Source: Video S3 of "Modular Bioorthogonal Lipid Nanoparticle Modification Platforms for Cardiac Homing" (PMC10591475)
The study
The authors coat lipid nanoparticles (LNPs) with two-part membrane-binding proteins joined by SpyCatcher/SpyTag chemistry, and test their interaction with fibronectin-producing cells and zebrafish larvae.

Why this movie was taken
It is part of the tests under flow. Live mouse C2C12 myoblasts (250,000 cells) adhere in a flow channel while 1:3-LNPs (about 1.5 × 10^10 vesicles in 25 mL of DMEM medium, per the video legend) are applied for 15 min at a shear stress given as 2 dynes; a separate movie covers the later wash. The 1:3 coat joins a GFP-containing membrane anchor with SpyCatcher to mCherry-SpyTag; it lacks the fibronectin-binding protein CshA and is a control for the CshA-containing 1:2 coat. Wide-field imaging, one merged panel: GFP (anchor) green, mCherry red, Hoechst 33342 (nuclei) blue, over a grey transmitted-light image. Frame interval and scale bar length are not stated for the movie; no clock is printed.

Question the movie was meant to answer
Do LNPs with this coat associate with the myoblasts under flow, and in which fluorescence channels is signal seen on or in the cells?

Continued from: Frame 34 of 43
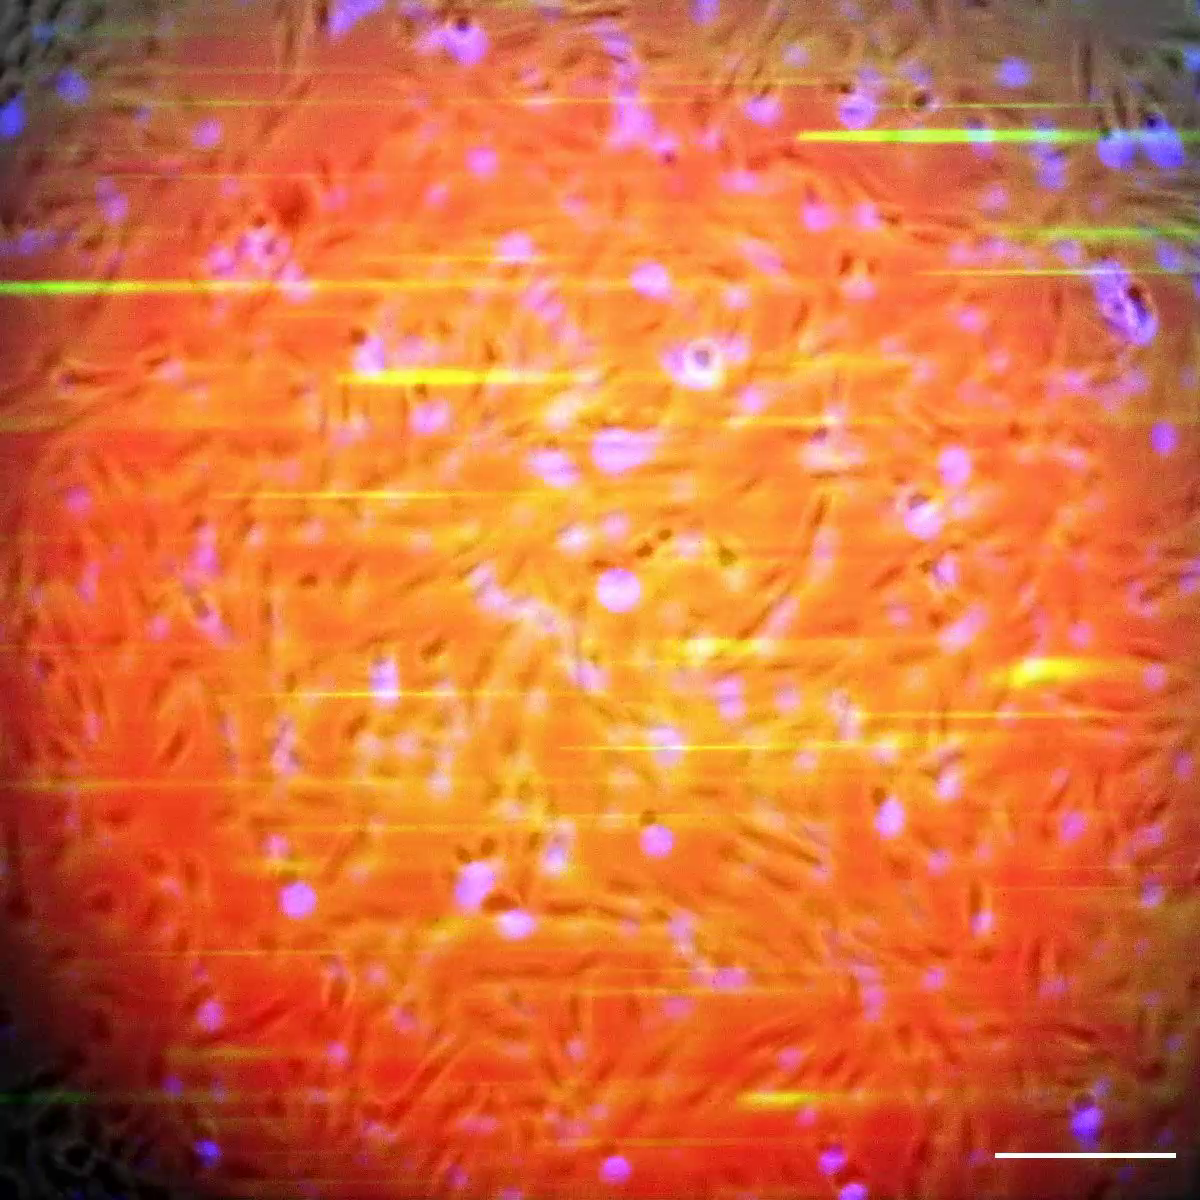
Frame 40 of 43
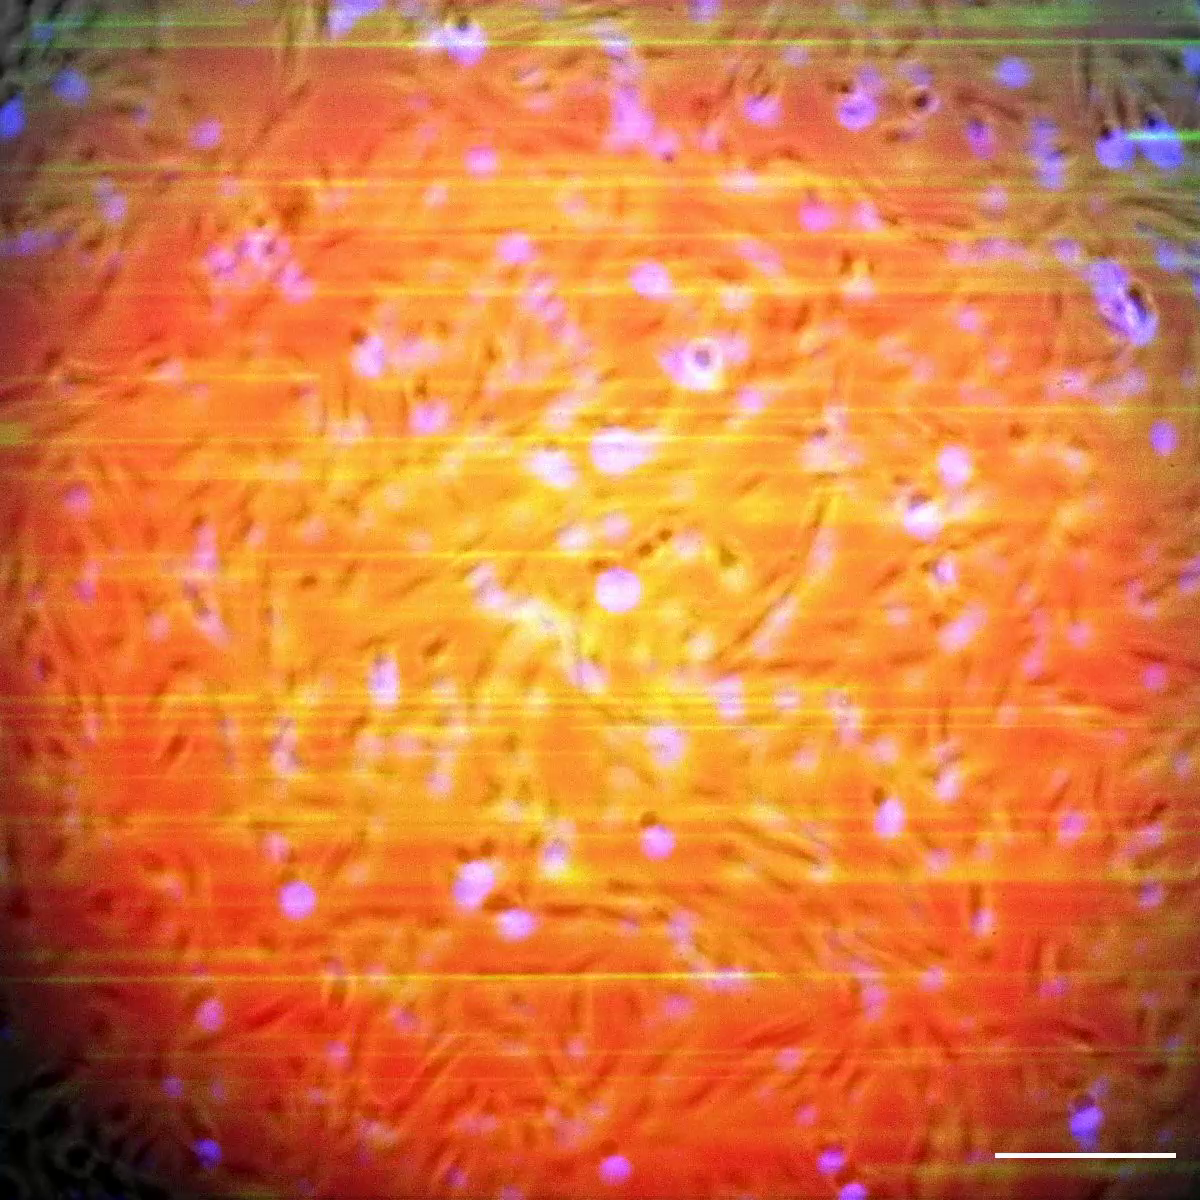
The flow returns to carrying coated material quickly past the myoblasts, and the tapered GFP bodies of the slower moment leave nothing behind. Long streaks across the sheet replace them in the next frame, so the lull was brief. The brightest body near the right margin disappears with the rest, confirming that it was not attached.

A strong GFP streak then ends just short of a conspicuous rounded cell near the centre. No GFP body remains at its end, and the cell's whitish rim was already present, so this is better read as transit cut by the exposure than as capture. Near the upper-right nuclei, a short GFP segment occupies the lane of an earlier bright streak, but that lane was clear in between; a new arrival explains it better than retained coat.

The GFP haze fluctuates in lanes along the flow axis. Beneath it, GFP over cell-covered areas continues to rise slowly above the cell-free gaps, while mCherry at the unsaturated margins gains no such pattern. Slow collection of anchor-bearing particles or free anchor on or in the cells would explain this. The flat and conspicuous rounded cells stay attached.

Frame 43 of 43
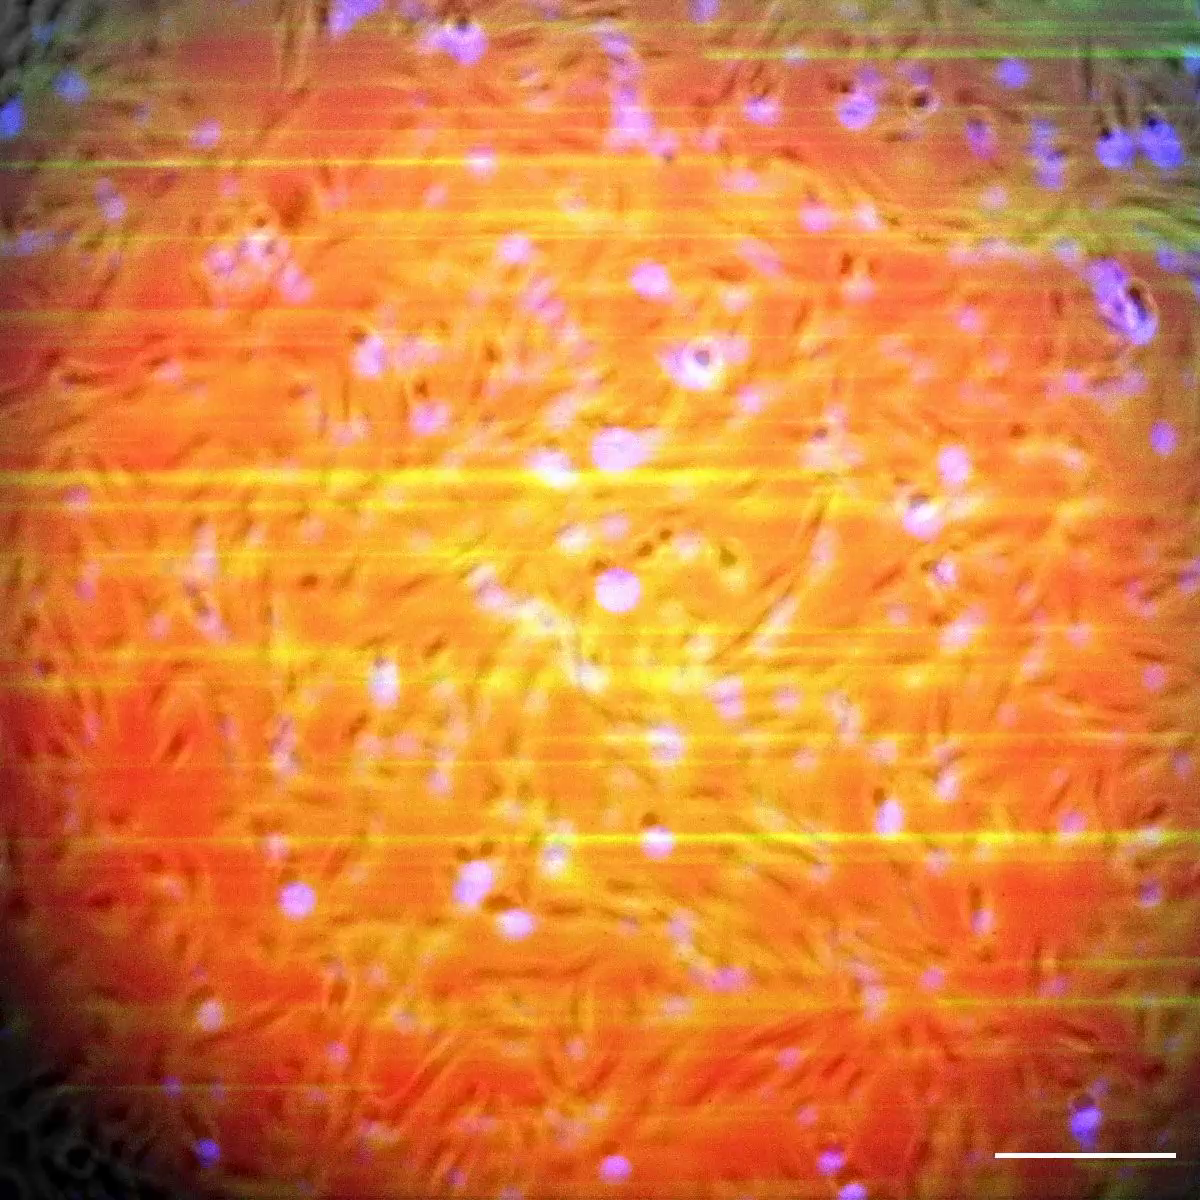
The movie ends with the flow still delivering GFP-bearing material and the myoblasts carrying a weak GFP signal of their own, although they retain no visible aggregates. The short GFP segment near the upper-right nuclei is gone by the next frame, so it was a passage, not retained coat. A broad streak then crosses a nucleus in the lower left of the sheet and whitens it for a single frame; the nucleus regains its pinkish tint once the streak has passed, direct support for overlay over uptake. GFP haze now reaches more of the lower cells, again in lanes along the flow axis.

Under these lanes, GFP over cell-covered areas exceeds cell-free gaps by about four times the margin in the first flowing frames. This build-up was gradual while the haze swung up and down, so it probably reports anchor-bearing material associating with cells despite the absence of CshA. SpyCatcher, the anchor or nonspecific contact could each mediate it, and soft focus leaves surface and internal signal unresolved. mCherry shows no matching cell pattern at the unsaturated margins and cannot be judged in the saturated centre, so the intact coat is not demonstrated. Flat and conspicuous rounded cells remain attached.

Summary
C2C12 myoblasts hold a spread sheet against flow while LNP-coated material passes over them. The coat lacks CshA, but its SpyCatcher derives from a fibronectin-binding adhesin [PMC6539128], so association could come from SpyCatcher, the anchor or nonspecific contact. Frame 1 catches slow GFP-bearing bodies, probably aggregates, which become fast streaks by frame 2. Streaks then keep changing lanes, with slower moments at frames 10 and 34, probably pump lulls. None leaves a visible aggregate. Beneath them, GFP slowly becomes brighter over cell-covered areas than over cell-free gaps, about fourfold between frames 2–5 and 38–43.

The mCherry haze, already present in frame 1, collapses in frame 6, rebounds in frame 7 and then saturates over the centre. Outside the saturated centre, GFP and mCherry hazes largely rise and fall together (frames 26–30), fitting passing labelled medium or changes in illumination or scaling. A rounded body detaches between frames 22 and 23; most flat cells stay attached. The frame interval is not stated, so I cannot place these events within the 15 min exposure.

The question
Partly answered: GFP probably associates with the myoblasts, mCherry is not shown to. The GFP gain follows cells rather than gaps and continues through rises and falls of the haze; at the unsaturated margins mCherry gains no such pattern, which argues against transmitted-light blur as the cause. The signal is weak and blurred, so surface binding and uptake cannot be separated. Hoechst marks nuclei; a nucleus whitened by a streak recovers once it passes (frames 42–43), so that tint is overlay. The separate wash movie assigned to this coat by file order, in a different field, shows GFP clearly on cells and not in gaps, supporting association that outlasts flow. Cells in the 1:2 exposure movie are also GFP-patterned, but different fields and display settings prevent a ranking of the two coats.

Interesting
First, the rounded body lost between frames 22 and 23 had a bright nucleus. It was probably a dying cell with weak adhesion, though mitotic rounding is possible. Detachment is fairly certain, its cause is not. A viability dye, annexin V and a mitotic marker under particle-free flow would separate these.

Second, Hoechst fades unevenly: many flat nuclei are distinct in frame 5 but faint by frame 18, while others, several beside rounded bodies, stay bright. Nuclear edges soften steadily over the same frames, so focus drift with bleaching is the likeliest cause; condensed chromatin in stressed cells could add to it. Confidence in a biological cause is low; refocusing and a viability dye would test it.

Third, GFP and mCherry seem to part company. Where mCherry is unsaturated, streaks carry only a small mCherry increment beside their GFP, and the cells gain GFP alone. In the wash movie mCherry haze still covers cell-free gaps, so some of it may be background rather than coat. Aggregates and cells may hold anchor with little coupled mCherry, but unequal exposure and gain would look similar. Confidence is low. Gel analysis of coupling, particle purification, a particle-free mCherry-channel control and simultaneous two-colour single-particle imaging would decide.

